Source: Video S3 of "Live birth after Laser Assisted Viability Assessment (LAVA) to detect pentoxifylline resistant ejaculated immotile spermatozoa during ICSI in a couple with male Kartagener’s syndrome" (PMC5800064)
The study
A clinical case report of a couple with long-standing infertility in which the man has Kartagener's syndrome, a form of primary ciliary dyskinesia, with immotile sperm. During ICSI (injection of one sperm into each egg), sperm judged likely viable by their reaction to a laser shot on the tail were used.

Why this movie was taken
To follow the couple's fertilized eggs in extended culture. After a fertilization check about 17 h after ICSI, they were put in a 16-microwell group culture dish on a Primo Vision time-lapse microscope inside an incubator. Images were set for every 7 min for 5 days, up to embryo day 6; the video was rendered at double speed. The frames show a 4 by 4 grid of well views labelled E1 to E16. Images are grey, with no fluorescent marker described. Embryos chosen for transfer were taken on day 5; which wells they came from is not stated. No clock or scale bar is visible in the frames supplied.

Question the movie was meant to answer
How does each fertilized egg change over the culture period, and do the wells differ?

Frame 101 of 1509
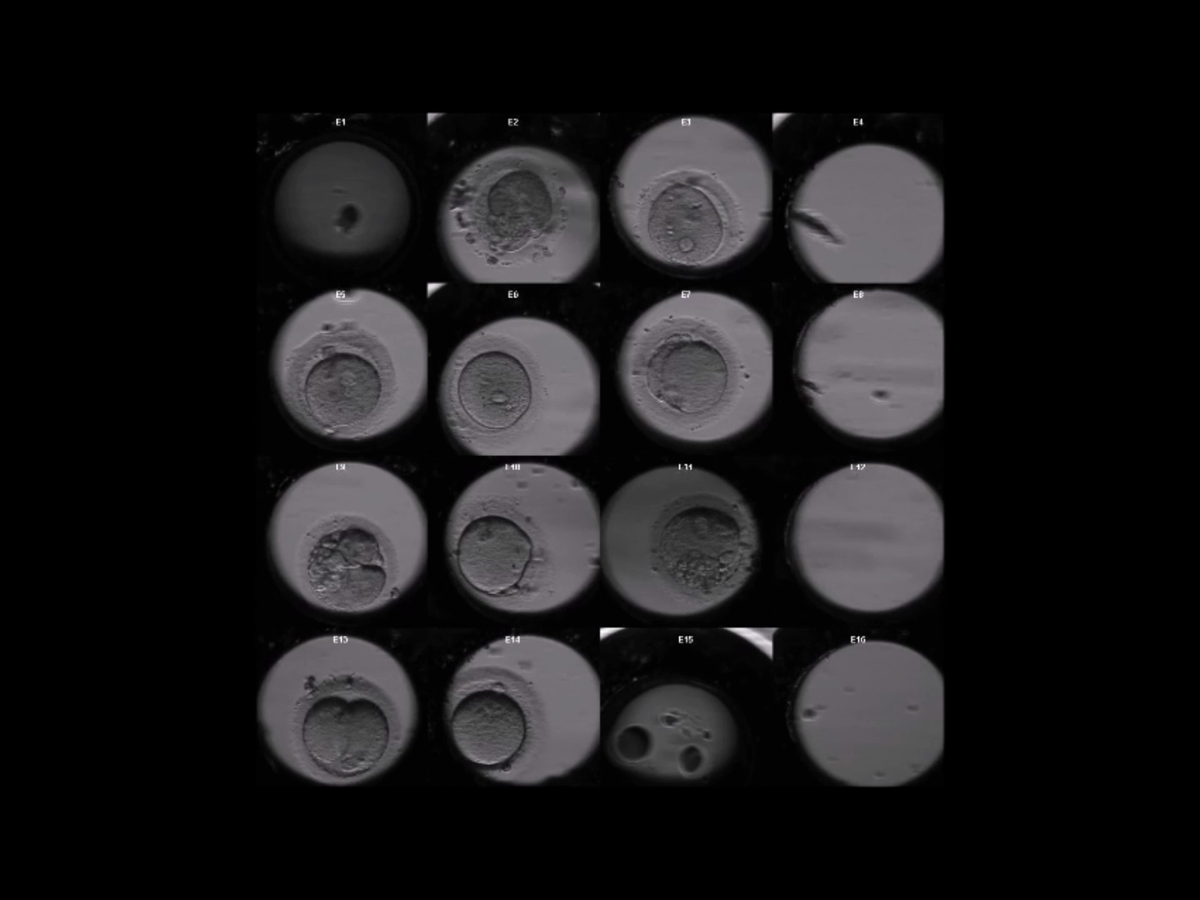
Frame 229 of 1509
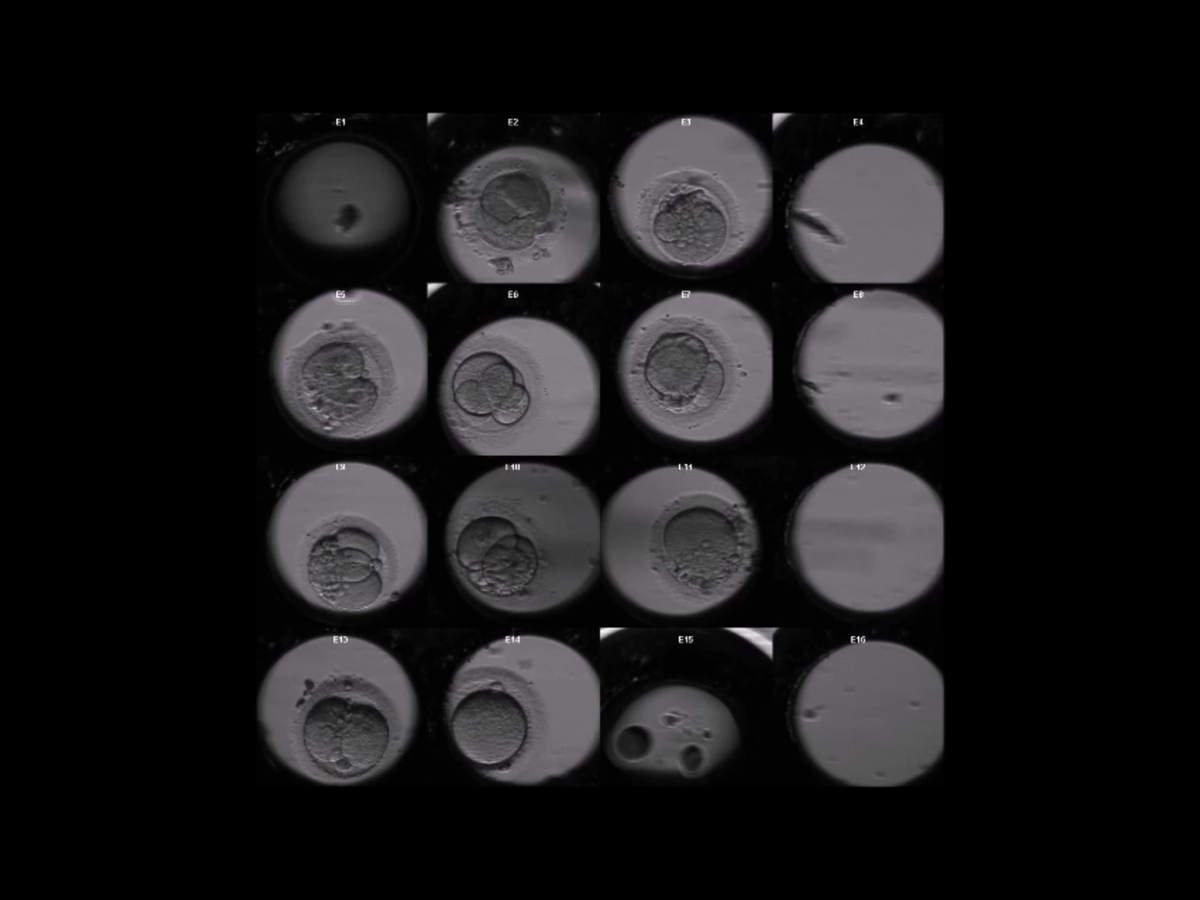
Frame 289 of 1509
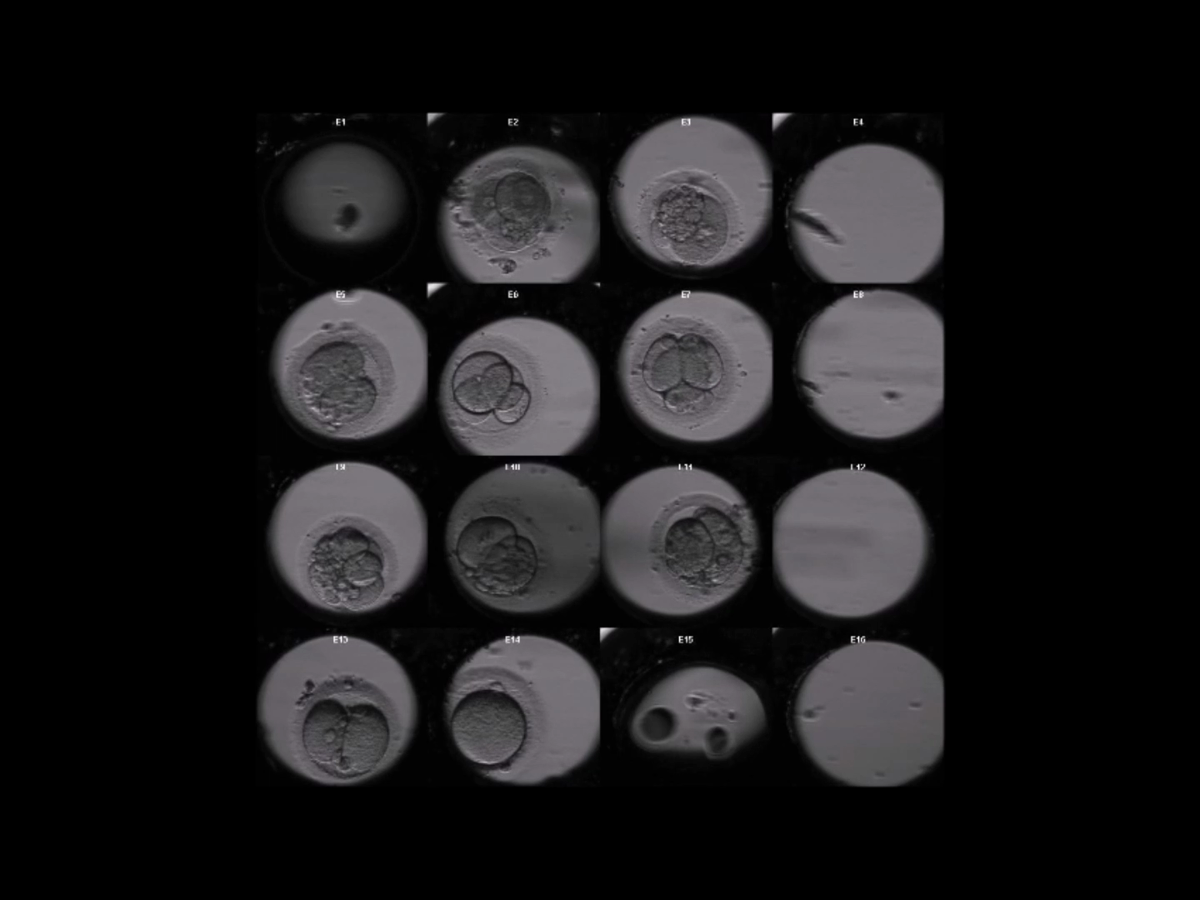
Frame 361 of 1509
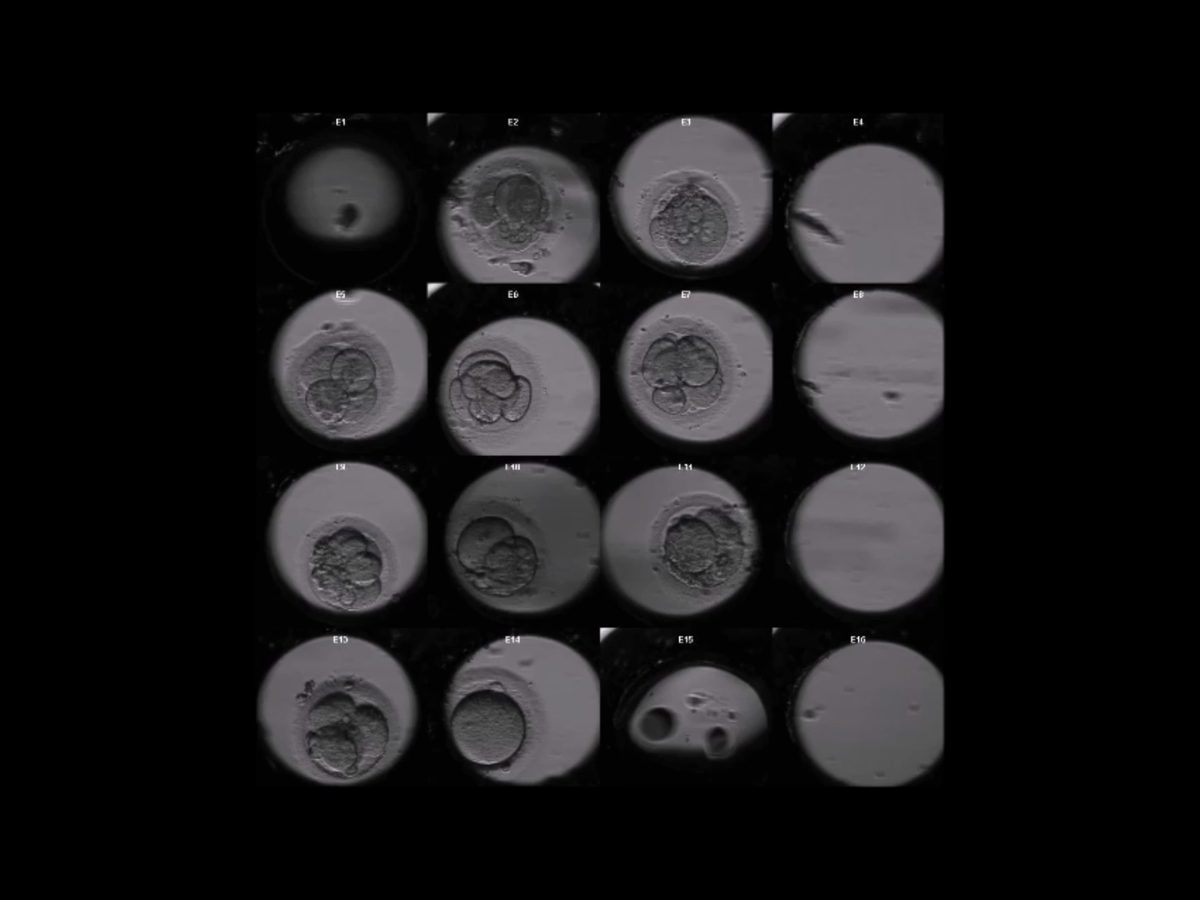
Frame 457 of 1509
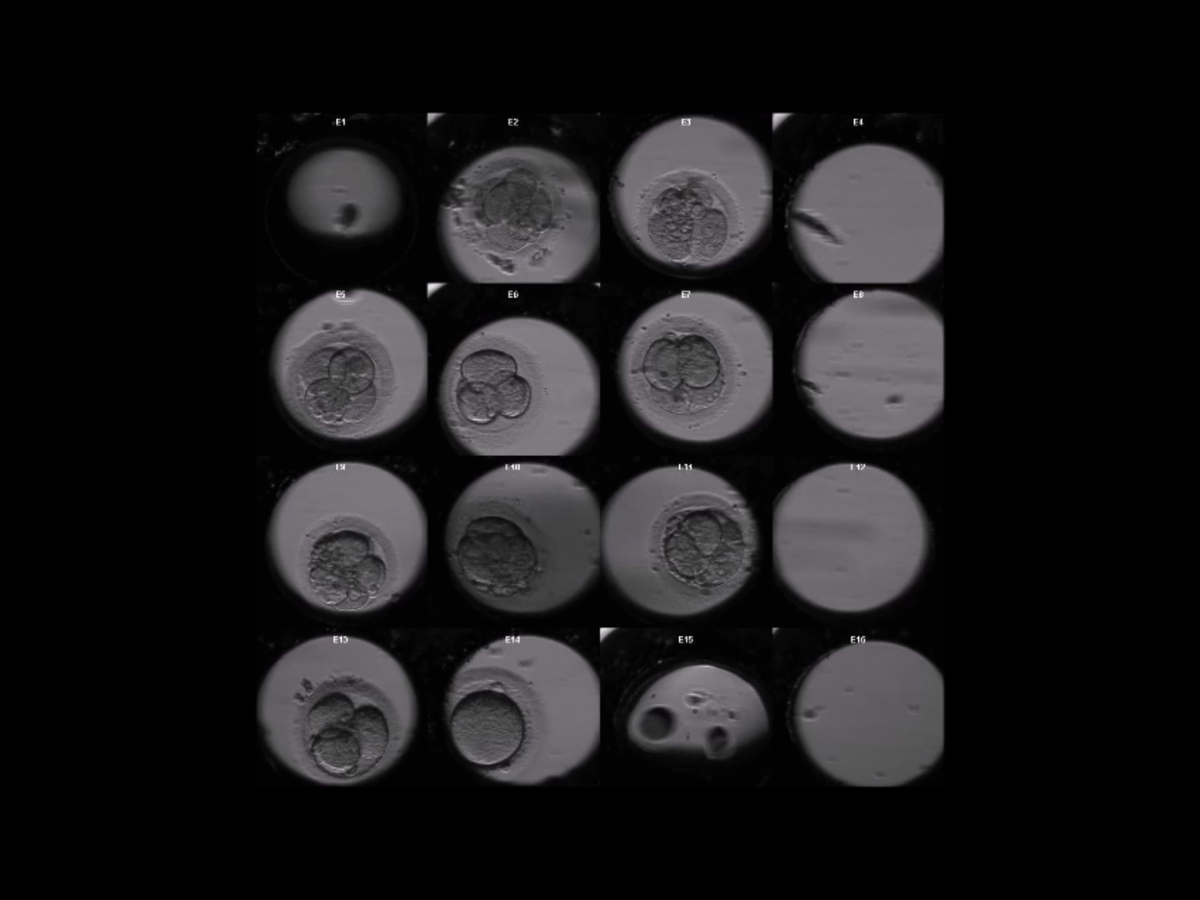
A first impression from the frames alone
The embryo with one of the most fragmented first cleavages is first to compact, cavitate and expand. Seen: E9 splits across a ragged middle and sheds many fragments (frames 87-130). Its smooth side keeps dividing beside them, its borders fade from about frame 748, pale spaces open by about 1037, and it is an expanded blastocyst with a clump against one wall by 1164. A few small bodies stay outside the compacted mass. Established: heavy fragmentation generally lowers the chance of forming a blastocyst. Inference: the lost cytoplasm may have carried little essential material, or compaction may have sorted poor cells and fragments out. It is unusual that the messiest cleavage precedes the fastest blastocyst in this group.

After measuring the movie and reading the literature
Messy first division, yet first to become blastocyst
Of nine dividing human embryos, six fragmented at their first division and one of those six was the first to become a hollow blastocyst, which is unsurprising by chance; its well then empties at about the time of the day-5 transfer that led to live births.

The cause of E9's speed and the fate of its fragments cannot be tested here: there is one focal plane, no nuclear marker and one such embryo. The observation itself holds. E9 is smooth to about frame 73, splits with a ragged furrow at 76-88 and heaps small bodies on one side. Two large smooth cells and a third round body lie beside this debris, and division resumes near 240. At 748-787 most borders fade while a few lumps stay outside; E2, E5 and E7 still show separate cells. This first compaction is partial and later loosens. Lasting fluid spaces open in E9 at 1018-1036, in E7 at 1081-1099, in E5 near 1140 and in E2 at about 1370-1440. E9's diameter rises 10% by 1102, against 1258 in E5. The spaces merge as the shell expands, so they are a blastocoel.

The paradox is weak. At matched delay after first cleavage, 6 of 9 cleaving embryos carry much debris (E2, E3, E5, E9, E10, E11). By my reading 3 of those 6 become blastocysts (E9, E5, E2), and 1 of the 3 cleaner ones does (E7). A fragmenter coming first is therefore what chance would often give. These counts are too small to show that fragmentation is harmless.

I first favoured a head start, because cleavage-to-cavity intervals are alike in E9, E7 and E5 (about 950, 985 and 990 frames). Other measurements go against it as the main cause. E2 starts earliest of the four blastocysts and cavitates last, E11 and E13 start early and give none, and E7's productive division comes only at about 270-280, making its interval shorter than E9's. It remains a partial contributor. Dispensable cytoplasm and sorting at compaction are possible but untested: some lumps are seen outside, the rest become covered or merged.

E7 and E9 are present at 1186 and gone at 1189, on day 5 by the inferred clock. The paper transferred two blastocysts on day 5, and a boy and monozygotic girls were born. By inference these were E7 and E9 and both implanted, so the fragmented embryo very probably gave at least one child. The paper does not say this of any well; none of its four figures shows embryos.

This is known in kind. PMC6077517 reports a severely fragmented embryo with on-time first division, a blastocyst and a birth. What remains new is one fragmenter that was also fastest among siblings. A three-way first division, which PMC5132229 never saw lead to birth, cannot be decided from these pixels.

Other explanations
(a) Sorting at compaction frees the embryo of bad cells or fragments. For: lumps outside the mass at 748-949; the literature on expelled debris (PMC7539487, abstract only). Against: no nuclear marker, lumps not distinct after about 973, 1 embryo. About 30% as a contributor; untested.
(b) Many apparent fragments were parts of true blastomeres or were resorbed. For: a large round body emerges from the ragged zone at 103-115. Against: many small bodies persist beyond frame 660. About 40% for part of the material; untested.
(c) Lost cytoplasm carried little of importance. No loss was measured; untested, about 20%.
(d) Artefact: vacuoles, focus change, or another embryo first. Under 3%: spaces merge, diameter rises, no sibling among nine cavitates clearly earlier.
(e) Fragmentation speeds development. Under 3%: 5 of 6 fragmenters are slower than little-fragmented E7 or form no clear blastocyst.

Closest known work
PMC6077517 (opened), nearest: live birth from a severely fragmented embryo followed by time-lapse. First division 24.7 h, blastulation 114 h, fragments pushed aside. Same: heavy early fragmentation, on-time first division, blastocyst, birth. Differs: single transfer, so parentage certain. What is left as new here: only that a fragmenter was also the fastest among siblings that can be ranked in one dish, with immotile sperm.
PMC11063553 (passages): abnormal cleavage lowers blastulation but not live birth after full blastulation (direct cleavage 7/27, 25.9%, vs 30.8%). Fragmentation not studied.
PMC5132229 (passages): direct cleavage at first division, 8.2% blastocysts, no known live birth.
PMC1796880 (passages): good blastocysts with >10-50% day-3 fragments still implant, 29.7% vs 49.4%. Static scoring.
PMC11092204 (passages): systematic review of fragmentation; lists a time-lapse record of fragments being internalised.
PMC13124717 (passages): cleavage and compaction against birth; severe fragmentation not included.
PMC7539487, PMC9883889 (abstract openings only): debris expulsion; partial compaction.

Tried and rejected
Head start as the main cause (my first draft): demoted after checks, because E2, E11 and E13 start early without being fast and E7's productive division is late. 'E2 cavitates only after 1400' and 'E3 and E10 form nothing': corrected by a check. Automatic texture score for fragmentation: rejected; it scored 0.3-0.5 on intact zygotes, did not separate E6 and E13 from fragmented wells, and several circle fits were off-centre, so fragmentation is judged by eye only. Diameter curves for E2, E10, E11, E14: rejected. Two inner clumps in E9 as the source of the twins: one clear clump at 1156-1174 and a vague left-wall thickening, not enough, and E7 could equally be the source. Repeated or spliced frames: large changes only at start-up and stage moves. One timing sheet crashed for frames after 1189 and was rerun.

